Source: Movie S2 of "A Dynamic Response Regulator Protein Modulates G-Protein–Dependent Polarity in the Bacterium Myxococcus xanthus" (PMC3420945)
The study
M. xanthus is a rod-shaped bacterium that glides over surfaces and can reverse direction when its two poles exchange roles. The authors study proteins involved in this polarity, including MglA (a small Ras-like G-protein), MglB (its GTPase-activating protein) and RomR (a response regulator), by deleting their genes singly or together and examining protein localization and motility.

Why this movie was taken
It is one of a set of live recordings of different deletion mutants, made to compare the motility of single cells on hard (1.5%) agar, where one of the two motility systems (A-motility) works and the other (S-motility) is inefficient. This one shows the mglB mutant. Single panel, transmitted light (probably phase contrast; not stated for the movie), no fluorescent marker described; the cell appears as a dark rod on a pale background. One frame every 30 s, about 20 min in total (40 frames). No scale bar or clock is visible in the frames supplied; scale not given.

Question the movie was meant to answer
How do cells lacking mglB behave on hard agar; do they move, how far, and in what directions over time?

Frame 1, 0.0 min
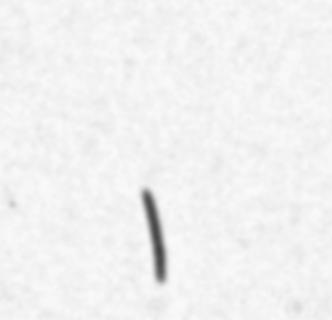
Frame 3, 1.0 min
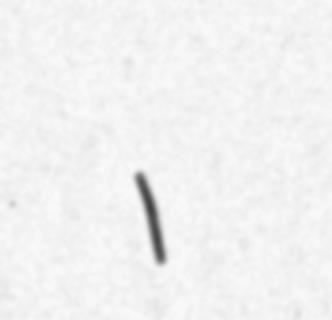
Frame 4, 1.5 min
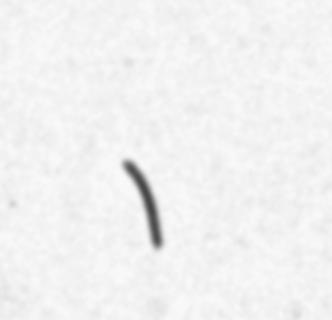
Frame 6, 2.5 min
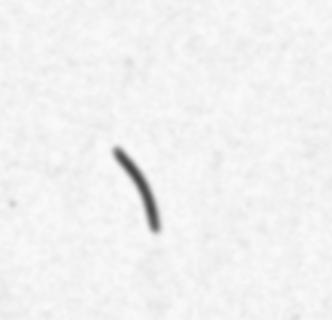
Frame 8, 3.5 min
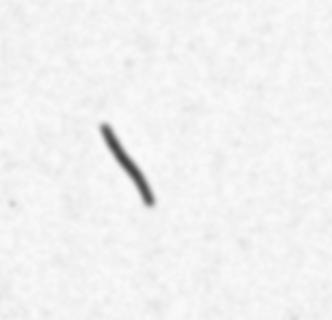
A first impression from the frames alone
Turning points are pinned in space, and the cell never clearly leaves ground it has already covered. Seen: the home turn (about 11.5 min) falls on the frame 1 position almost exactly. The second outer turn (about 17.0 to 17.5 min) falls just short of the first (6.5 min), by about a tenth of a cell length. Leg lengths agree (about 1.2 lengths) although leg durations differ (about 6.5, 5 and 5 min, the middle ones depending on how the home pause is divided). Distance or place therefore looks better conserved than time. Known: other work reports that mglB mutants reverse after about one cell length. Inference: besides a cell-length rule, such as complexes reaching the rear unreleased, reversal could be favoured when the leading pole reaches the edge of its own earlier trail, trapping the cell there. Only three turns are available, so chance remains possible.

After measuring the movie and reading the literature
A mutant bacterium swings between two places
One filmed gliding bacterium lacking the polarity protein MglB shuttled along one narrow track and turned three times at nearly the same two places, which the known habit of reversing about every cell length already predicts, so the movie gives no evidence that the cell senses the edge of its own trail.

The tests that would decide between a fixed place and a fixed distance, many mglB cells followed for hours with slime imaged, cannot be run: there is one cell, three turns, two complete legs, and no second mglB movie.

Myxococcus xanthus glides by adhesion complexes that assemble at the front and should be taken apart at the rear. MglB helps by switching off MglA. The first reader saw that a cell lacking MglB turns in nearly the same places and wondered whether it is trapped by the edge of its own trail.

The observation holds for this cell. It is 95 px long, and specks scatter by 1.7 to 2.7 px. Pole A is at 1.231 cell lengths in frame 1 and 1.219 at the home turn. The outer turns differ by 0.088 lengths, a real shortfall of 8 px. The legs lie on one another to within 1.6 px.

The comparison with time does not hold up. Frame 1 is where filming starts, not a turn. The complete legs are 1.21 lengths in 5.0 min and 1.13 in 5.5 min, which cannot rank distance against duration. The gap between the two outer turns is simply the difference between those legs. Unrelated runs would agree this well 4-21% of the time.

The trail-edge idea is not supported. The first outer turn came beyond anything covered on film, and the second came short of that edge. A faint dark line lies on the outer path before the cell arrives (p 0.011) and continues straight past the turn (p 0.003). None of 12 control poles in the other movies shows it. But it is weak: beyond the end, frames 1-3 alone give p 0.07, ground the cell certainly crossed is no darker, and an injected line of that depth is recovered 63% of the time. It is a hint of an older track, no more.

The other movies show 11 cells of other genotypes that move at most 0.13 lengths; they set the tracking floor and cannot repeat the test. The source paper says mglB cells hyper-reverse and plots cumulated distance. Its Fig 6B shows one mglB cell with a single reversal, and Fig S1B a cell with mglB intact reversing five times in about 14 min, so short swings alone are not specific to mglB.

An earlier paper reported that mglB cells almost always reverse after one cell length, called it pendulum motion, and proposed unreleased rear complexes as the cause (repeated). That rule, acting along one track, predicts this pattern. The mechanism in this cell is untested.

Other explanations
1. Trail-edge trapping (first reader). About 5%. The deciding tests (slime imaging, many cells, hours of tracking) cannot be run here. FOR: no new ground after the first outward leg. AGAINST: the second outer turn came 8.4 px short of the earlier edge, and the first outer turn, which set that edge, came beyond anything covered on film. HINT ONLY: a faint dark line (about 2 grey levels) lies on the outer path in frames 1-3, before the visit (z -2.55, p 0.011), and runs on beyond the outer end (z -2.9, p 0.003; p 0.005 with a random-orientation null), in early and late halves and in near and far segments (p 0.007-0.03). In a scan of 18 measurable directions straight ahead is the lowest (z -2.9; next -1.5 and -1.1 at its neighbours), and 0 of 12 lines ahead of poles of the hardly moving cells in S1, S3 and S4 reach z -2 (lowest -1.3). AGAINST calling it a trail: frames 1-3 alone give only p 0.07 beyond the end; ground the cell certainly crossed gives z -1.6 (p 0.06) and -2.6, no darker; an injected 2-level line passes z of about -2 only 63% of the time; the direction was first looked at; published slime trails are phase-bright. Codec leakage is not fully excluded.
2. Local obstacle at home. About 5%. FOR: a fixed speck at row 307 lies on the path's continuation, about 25 px past pole B's tip. AGAINST: never touched on film; no object close to the outer turn.
3. Fixed time between reversals. About 5%. Complete legs of 5.0 and 5.5 min do not exclude it; the fast fourth leg would discriminate but the film stops.
4. Drift, duplicated frames or an edited loop: excluded.

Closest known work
Nearest: PMC2907295 (opened; Fig 2D read as caption and text only). Same: deltamglB cells reverse after about one cell length (n = 10), about 10 reversals/h, 'pendulum' motion, with a model in which unreleased A-motility complexes reaching the rear switch direction. Differs: run length, not absolute turning places or trails, in the passages read. Left as new: only the description of one cell's turning places, which follows from that rule.
PMC6876712 (opened): repeats 'exactly one cell length' on deleting mglB, attributed to impaired Agl-Glt disassembly, with reduced distance to origin; no trail test seen.
PMC3441718 (opened): mglB reversal frequency; no turning places seen.
PMC4881031 (opened): gliding cells preferentially follow slime trails and furrows, phase-bright; no reversal at a trail end in the passages read.
PMC10803039 (opened in part): model linking substrate mechanics to reversal through engaged motors; no trail-edge rule seen.
Searches on trail and reversal showed no paper on reversal at the edge of a cell's own trail.

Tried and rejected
Drift, repeated frames and spliced loops. Speed against position by leg: no reproducible braking at one place; the first outer approach slows over about 3 min, the second is abrupt. Early trail profiles were noisy and were replaced by shifted-path nulls, a random-orientation null, a direction scan, 12 control poles and injected lines. Of two tests on certainly vacated home ground one was not significant (z -1.6). The profile beyond home is dominated by a fixed speck and was not used. Comparing variance of run distance and duration was dropped: two complete legs.

